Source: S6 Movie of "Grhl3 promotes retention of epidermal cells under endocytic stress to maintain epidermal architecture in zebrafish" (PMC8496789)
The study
The authors study how the two-layered epidermis of zebrafish embryos keeps its architecture when its cells are stressed. They use morpholinos and mutants to reduce the motor protein Myosin Vb (earlier work reported that outer-layer, or peridermal, cells round up without it), the transcription factor Grhl3, or both, and film the living skin.

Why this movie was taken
It is the control for matching movies of embryos with reduced grhl3, alone or together with myoVb. The embryo received control (mismatch) morpholino; which one is not stated. The view is the periderm of the dorsal head at about 36–38 hours post fertilization. The signal, shown in grey, is most likely lynEGFP from the cldnB:lynEGFP line (the caption does not name it), which marks cell borders and intracellular membrane compartments. Single panel, cropped; each frame is a maximum intensity projection of a confocal stack. One stack every 90 s, 92 frames; the printed clock (min:s) runs from 00:00 to 136:30. Scale bar 25 µm. The paper does not identify the very bright bodies.

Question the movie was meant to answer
What do the edges of peridermal cells look like, and how do they behave over time, in a control embryo?

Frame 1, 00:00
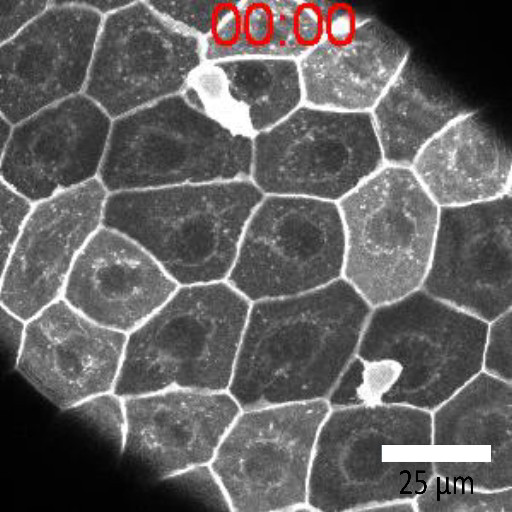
The periderm is the thin outer sheet of the embryo's two-layered skin. Its flattened cells join edge to edge and seal the body over the basal epidermis. In epithelia generally, junctions coupled to cortical actomyosin hold such edges together under tension, while membrane traffic keeps surface area and junction components in balance. Myosin Vb carries recycling vesicles along actin, and Grhl3 controls epithelial genes, including junctional ones in other systems. This control embryo should have both, so it sets the baseline for how edges behave when neither is reduced.

At the start the sheet is intact. Polygonal cells roughly 20–30 µm across meet mostly at three-way corners, with no gaps and no rounded-up cells. Their borders are continuous and straight or gently curved, as expected if tension is balanced between neighbours, though a few carry small spurs. Inside, the presumed lynEGFP labels puncta, probably endosomes and other trafficking compartments, many gathered around the unlabelled nuclei. Cells differ in overall signal, perhaps through uneven transgene expression.

Two compact, intensely labelled bodies with irregular outlines lie at or near cell borders. They could be ionocytes, immune cells or dying cells; the projection hides their depth, so whether they sit in, above or below the periderm is open.

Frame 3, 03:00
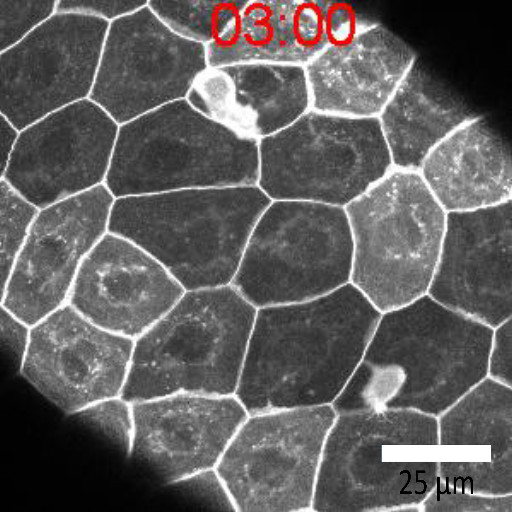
The periderm holds its packing over these three minutes. Every cell I can follow keeps the same neighbours and nearly the same outline, and the sheet shifts as a unit, which is more likely embryo movement or stage drift than cell migration. Tension and membrane supply along the borders therefore appear balanced on this timescale. The edges are not perfectly still: small spurs persist on some borders, and a thin veil of membrane now lies along part of the border near the lower bright body, perhaps a slight overlap or tilt of the lateral membranes.

In the strongly labelled cell beside the centre, puncta have regrouped around the nucleus, as expected for moving endosomes. Several other cells lose perinuclear signal while borders stay sharp, more likely a focus shift than lost compartments. The lower body dims too, but its base at the border stays bright with fine projections, so its bulk probably lies deeper than the junctions. That would fit an ionocyte or an immune cell.

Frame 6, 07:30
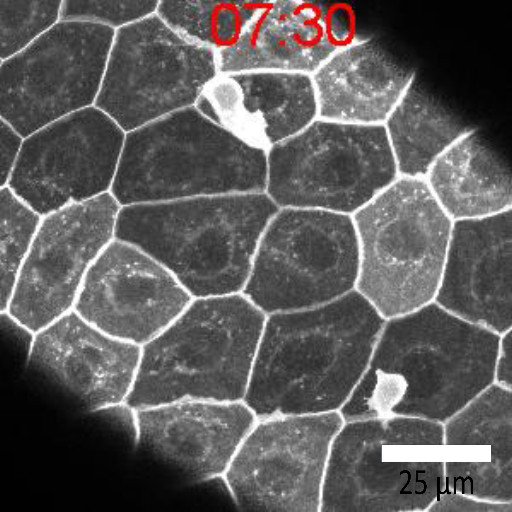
The control periderm keeps its architecture while its edges stay slightly irregular. All the cells I can follow retain their neighbours, and even the very short edge above the strongly labelled cell right of centre neither collapses nor lengthens clearly, so junctional tension still looks balanced. Bumps along that cell's upper border shift a little but persist, and small protrusions remain on a border at the far left. Zebrafish periderm is known to carry membrane ruffles on its basolateral side (PMC4169241), so such bumps are probably short projections at or below the junctions, although tilted lateral faces could look similar.

The lower bright body behaves as a living, probing cell. At 04:30 its base extends fine filaments roughly 5 µm across the border and over the neighbouring cell; by 07:30 they have shortened to a blunt knob. The thin strand that tied its far end to another border at the start no longer reaches it, leaving a pointed corner. Perinuclear rings return in other cells as this body brightens, so its bulk probably lies deeper than the junctions. Immune cell and migratory epidermal precursor both remain possible.

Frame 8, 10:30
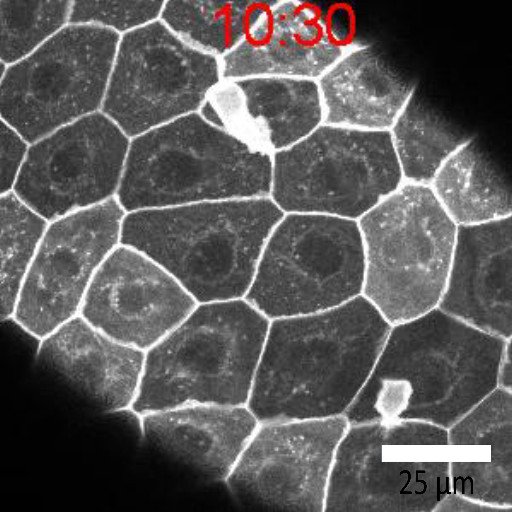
The control periderm keeps its junctional network stable while membrane at individual edges and inside cells continues to rearrange. Cells again retain their neighbours as the sheet drifts together, and the very short edge above the strongly labelled cell persists. One border of the small cell beside the upper bright body thickens progressively into an uneven band near its lower corner, without its corners separating. This could be local membrane folding, or the lateral faces tilting or overlapping. The bump on the strongly labelled cell's upper border persists too, so an edge can hold extra membrane for minutes without moving its corners.

In that cell, puncta that had lined the lower nuclear rim become prominent above and beside the nucleus, consistent with endosomal transport, although a focus shift may contribute.

The lower bright body dims and shows fine projections across the border at 09:00, then brightens and looks blunter, its projections much shorter. Its dimming with projections repeats the 03:00 appearance, so focus may explain part of this; rapid extension and retraction by a living cell remains plausible. The filaments again reach over the same neighbouring cell, as if the cell were probing that side.

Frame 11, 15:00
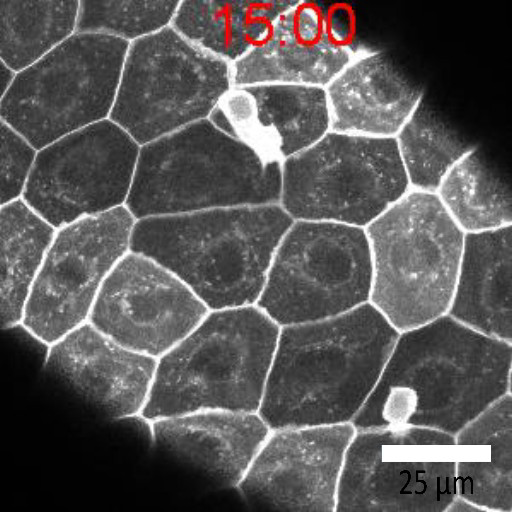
The control periderm still behaves as a mechanically balanced sheet, while the bright body at the small cell's border changes shape on its own. Its lower end, already at the three-way corner and at first ragged but blunt, sends several fine projections over the cell below by 13:30; by 15:00 one short, tapered spike is prominent. Its opposite end shows an increasingly distinct rounded, dimmer interior inside an intense rim, possibly a nucleus surrounded by labelled membrane. Together these features favour an intact, living cell with actin-driven protrusions, although focus could contribute and they do not separate an immune cell from an ionocyte. The lower body becomes rounder without leaving its border, with a short brush of projections still on the far side.

The surrounding cells keep their neighbours, and the very short edge below the upper body's corner persists. The small cell's uneven edge stays thickest near its lower corner, so that local folding or overlap lasts several minutes without breaking the junction. Perinuclear signal and some borders soften together toward the left, more likely defocus than altered trafficking.

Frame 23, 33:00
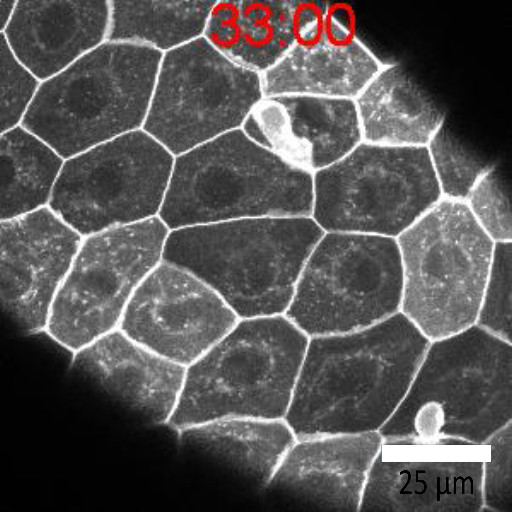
The control periderm goes another 18 minutes without exchanging neighbours. Even the very short edge below the upper bright body neither collapses nor lengthens clearly while the sheet drifts as a unit, which strengthens the case for balanced junctional tension. Fine bumps on the central cells' shared border show at 24:00–28:30 but are hidden at 19:30 and 33:00, as at 03:00, and cell interiors dim at the same moments. That rhythm of roughly 15 min fits a shifting focal depth better than membrane folding and unfolding: the bumps are probably longer-lived projections near or below the junctions.

The upper bright cell stays in place, with its rounded end and lower tip still against the same neighbours. Fine projections from that tip reach over the cell below, hooked or forked at 24:00 and almost gone by 33:00. Real extension and retraction remains plausible, though focus again contributes.

The lower bright body becomes a fairly smooth oval, but it is not simply anchored. Its base spreads into a bristly foot on the far side of the border, and its bulk draws slightly closer to that border. This suggests the beginning of a crossing; its identity stays open.

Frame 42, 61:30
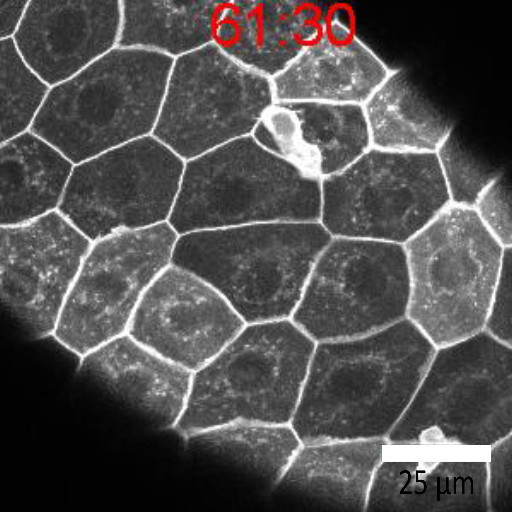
The control periderm has now kept every neighbour relationship I can follow for an hour. Its short edges stay about 5–7 µm long and central cells hold nearly constant areas, so junctional tension and membrane supply appear balanced over this hour. The fringe between the two central cells, clear at 58:30, is hidden at 61:30, when their interiors dim too; this repeats the 15-min focal rhythm and need not mean flattening. A small knob stands out on the upper border of a strongly labelled cell to the left, a border that has carried bumps near the same place since the start. Neither edge moves a corner.

Puncta encircle the nucleus of the lower central cell more clearly, perhaps through endosomal regrouping, though focus also alters these rings.

The upper bright cell keeps its position and its changing bristles. The lower body is crossing the border: its rear edge, about 9 µm from the border at 33:00, is now about 5 µm away, and bright signal has shown on the far side since about 46:30. It becomes short and angular as it passes, with the scale bar hiding the crossing itself. The junctions beside it stay closed, so a motile cell is probably moving beneath the periderm.

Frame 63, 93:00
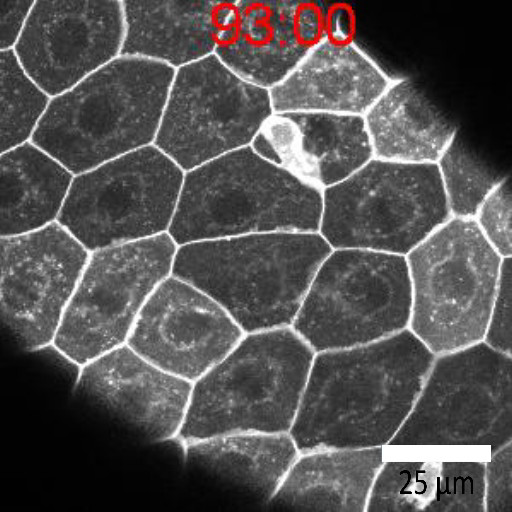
The control periderm keeps its neighbours for another half hour, and its short edges still neither collapse nor clearly lengthen, so the junctional network remains balanced. Extra membrane collects at particular spots instead. Discrete bumps have appeared on the border between the two central cells since about 66–70 min and are still there at 93:00. Toward the lower right, a border carries a bristly fringe that has strengthened since about 45 min and projects over one neighbour only. No corner has moved with them. A one-sided fringe fits basal projections of one cell reaching under the next, as described for the periderm's precursor layer (PMC2700972).

The lower bright body has carried its bulk across the border. Its rear edge disappears behind the scale bar at the border by about 73 min, and by 91:30–93:00 a ragged front points deeper into the next cell's territory. It moved about 0.2 µm/min relative to the sheet while visible junctions stayed intact, so a motile cell is probably passing beneath the periderm.

The upper bright cell stays put. Dark pockets in its lower half, faint since about 20 min, are clearer now as its signal fades, so they need not be newly formed vacuoles.

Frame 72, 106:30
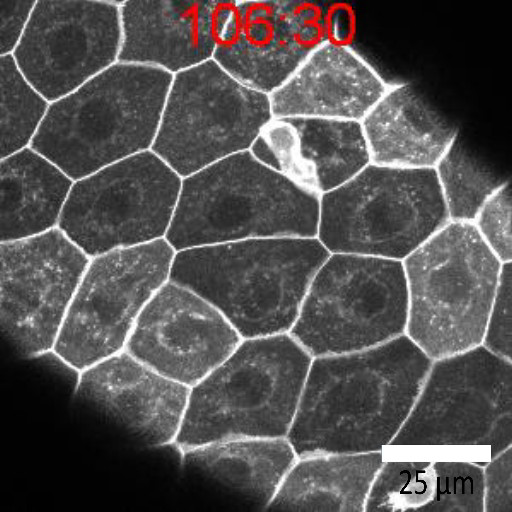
The control periderm stays mechanically balanced through this interval. Every cell I can follow keeps its neighbours and its short edges, and the sheet moves together. The bumps between the two central cells are pronounced at 102:00 and look low at 106:30, again in step with the focal rhythm, so they have probably persisted; the one-sided fringe toward the lower right persists as well. In the strongly labelled cell at the right, the perinuclear ring partly gives way to scattered puncta and short streaks above the nucleus, probably redistributed endosomes or tubules, although focus also alters these patterns.

The lower bright body takes on the shape of a crawling cell. By 105:00 a broad, ragged front fans out toward the far side of the same cell's territory, while its opposite end narrows to a stalk running back to the border it crossed, partly behind the scale bar. A protrusive front and trailing attachment make migration more convincing than passive drift, though they do not identify the cell.

The upper bright cell's dark pockets fill in and reappear within minutes as focus changes. A sliver of the small cell on its far side suggests that it lies across that cell, above or below.

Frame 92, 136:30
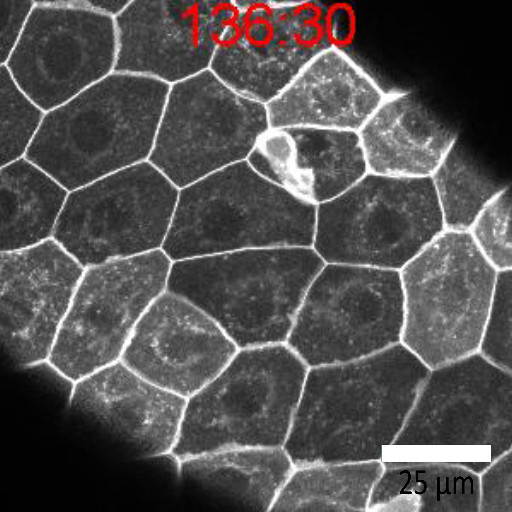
The control periderm ends as it began, a closed sheet whose cells keep their neighbours for more than two hours. None of those I can follow rounds up, divides or is extruded, and the short edges survive as the sheet drifts together. Fine bumps look sharper around 130 minutes and lower at 136:30, once more in step with focus, while the lower-right fringe persists. With no corner displaced, the baseline is a stable junctional network carrying small projections at fixed places along its edges, probably sustained by balanced tension and membrane recycling.

The upper bright cell remains at its three-way corner. Its rounded, dimmer interior persists while the pockets below it fill and reopen, which strengthens the nucleus reading over a focus artefact.

The lower bright body completes a migration step. Its ragged front reaches the border on the far side at about 120 min, and its trailing stalk parts from the border it had crossed at about 119–120 min. A short stub is left there, shrinking to a dot by 135:00. The body then rounds up its rear and advances slightly beyond the sheet's drift. Front extension followed by tail release supports a crawling cell, with identity still open and cropping hiding its lower part.

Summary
The periderm seals the embryo as a sheet of flattened cells joined edge to edge. Its upkeep probably depends on balanced junctional tension and steady membrane recycling, though neither was measured. In this control, the sheet stayed closed from 00:00 to 136:30. Every cell I could follow kept its neighbours, central cells kept nearly constant areas, and none rounded up, divided or was extruded. The sheet drifted as a unit, about 15 µm before 33:00 and about 7 µm afterwards.

Individual edges carried small bumps and fringes within this stable network. Bumps between the two central cells became prominent from about 66–70 min, and a fringe at the lower right strengthened from about 45 min. Many apparent flattenings, including those at 33:00, 61:30, 106:30 and 136:30, recur about every 15 min with dimming of cell interiors and so probably reflect focal depth. Puncta, probably endosomes, also shifted around nuclei, with the same caveat.

Two intensely labelled bodies behaved differently. The upper one stayed at its three-way corner. The lower one probed across a border with fine filaments from the first minutes, carried its bulk across by about 73 min, then extended a ragged front, reached the next border at about 120 min and released its trailing stalk at about the same time. Visible junctions stayed intact.

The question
Control peridermal edges are continuous, mostly straight or gently curved, and meet at three-way corners. They are stable in position but not completely smooth: small spurs, bumps and one-sided fringes sit at particular places, some for tens of minutes, without displacing corners. Even edges only about 5–7 µm long persist. The bumps are probably short basolateral projections, since ruffles are known there in younger wild-type periderm (PMC4169241). In the matching grhl3-morphant movie, by eye, beading and veils line more of the borders; in the double morphant, broad sheet-like projections spread over neighbours. The control showed neither across its field.

For this embryo and field, the movie answers the question clearly for architecture, as 00:00, 33:00, 93:00 and 136:30 show. It answers only partly for fine edge dynamics (58:30 against 61:30, 102:00 against 106:30), because projection, the 15-min focal rhythm and 90 s sampling blur real extension, folding, overlap and tilt. One control embryo cannot by itself show what Grhl3 or Myosin Vb contributes.

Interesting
1. The lower bright body crossed the border at about 0.2 µm/min relative to the sheet, with a ragged front and a trailing stalk that parted at about 119–120 min. Motility is well supported; identity is open. Mature skin ionocytes were found not to be motile, whereas precursors of neuromast-associated ionocytes migrate and invade, and cldnb:lynEGFP shows them (PMC11528218). An epidermal precursor therefore seems at least as likely as an immune cell, for which the pace looks slow. Test with ionocyte-precursor and leukocyte reporters and depth-resolved imaging.

2. Some borders are fringed repeatedly while adjacent ones stay smooth: one at the left carries bumps near the same place from 00:00 to 136:30, and the lower-right fringe projects to one side only. These could be basal projections under a neighbour, low-tension sites or membrane stores. I am fairly sure of the persistence, unsure of the cause; tilted lateral faces could also explain it. Test with laser cuts, actin and E-cadherin reporters, mosaic labelling and side views.

3. The upper bright cell looks solid at 00:00 but shows faint pockets from about 20 min that become clearer by 93:00 and 136:30. Its signal saturates the display early and fades later, so the pockets may have been there throughout. They could be vacuoles or gaps between membrane folds; confidence is low. Test with lower exposure, cytoplasmic and nuclear markers and unprojected stacks.

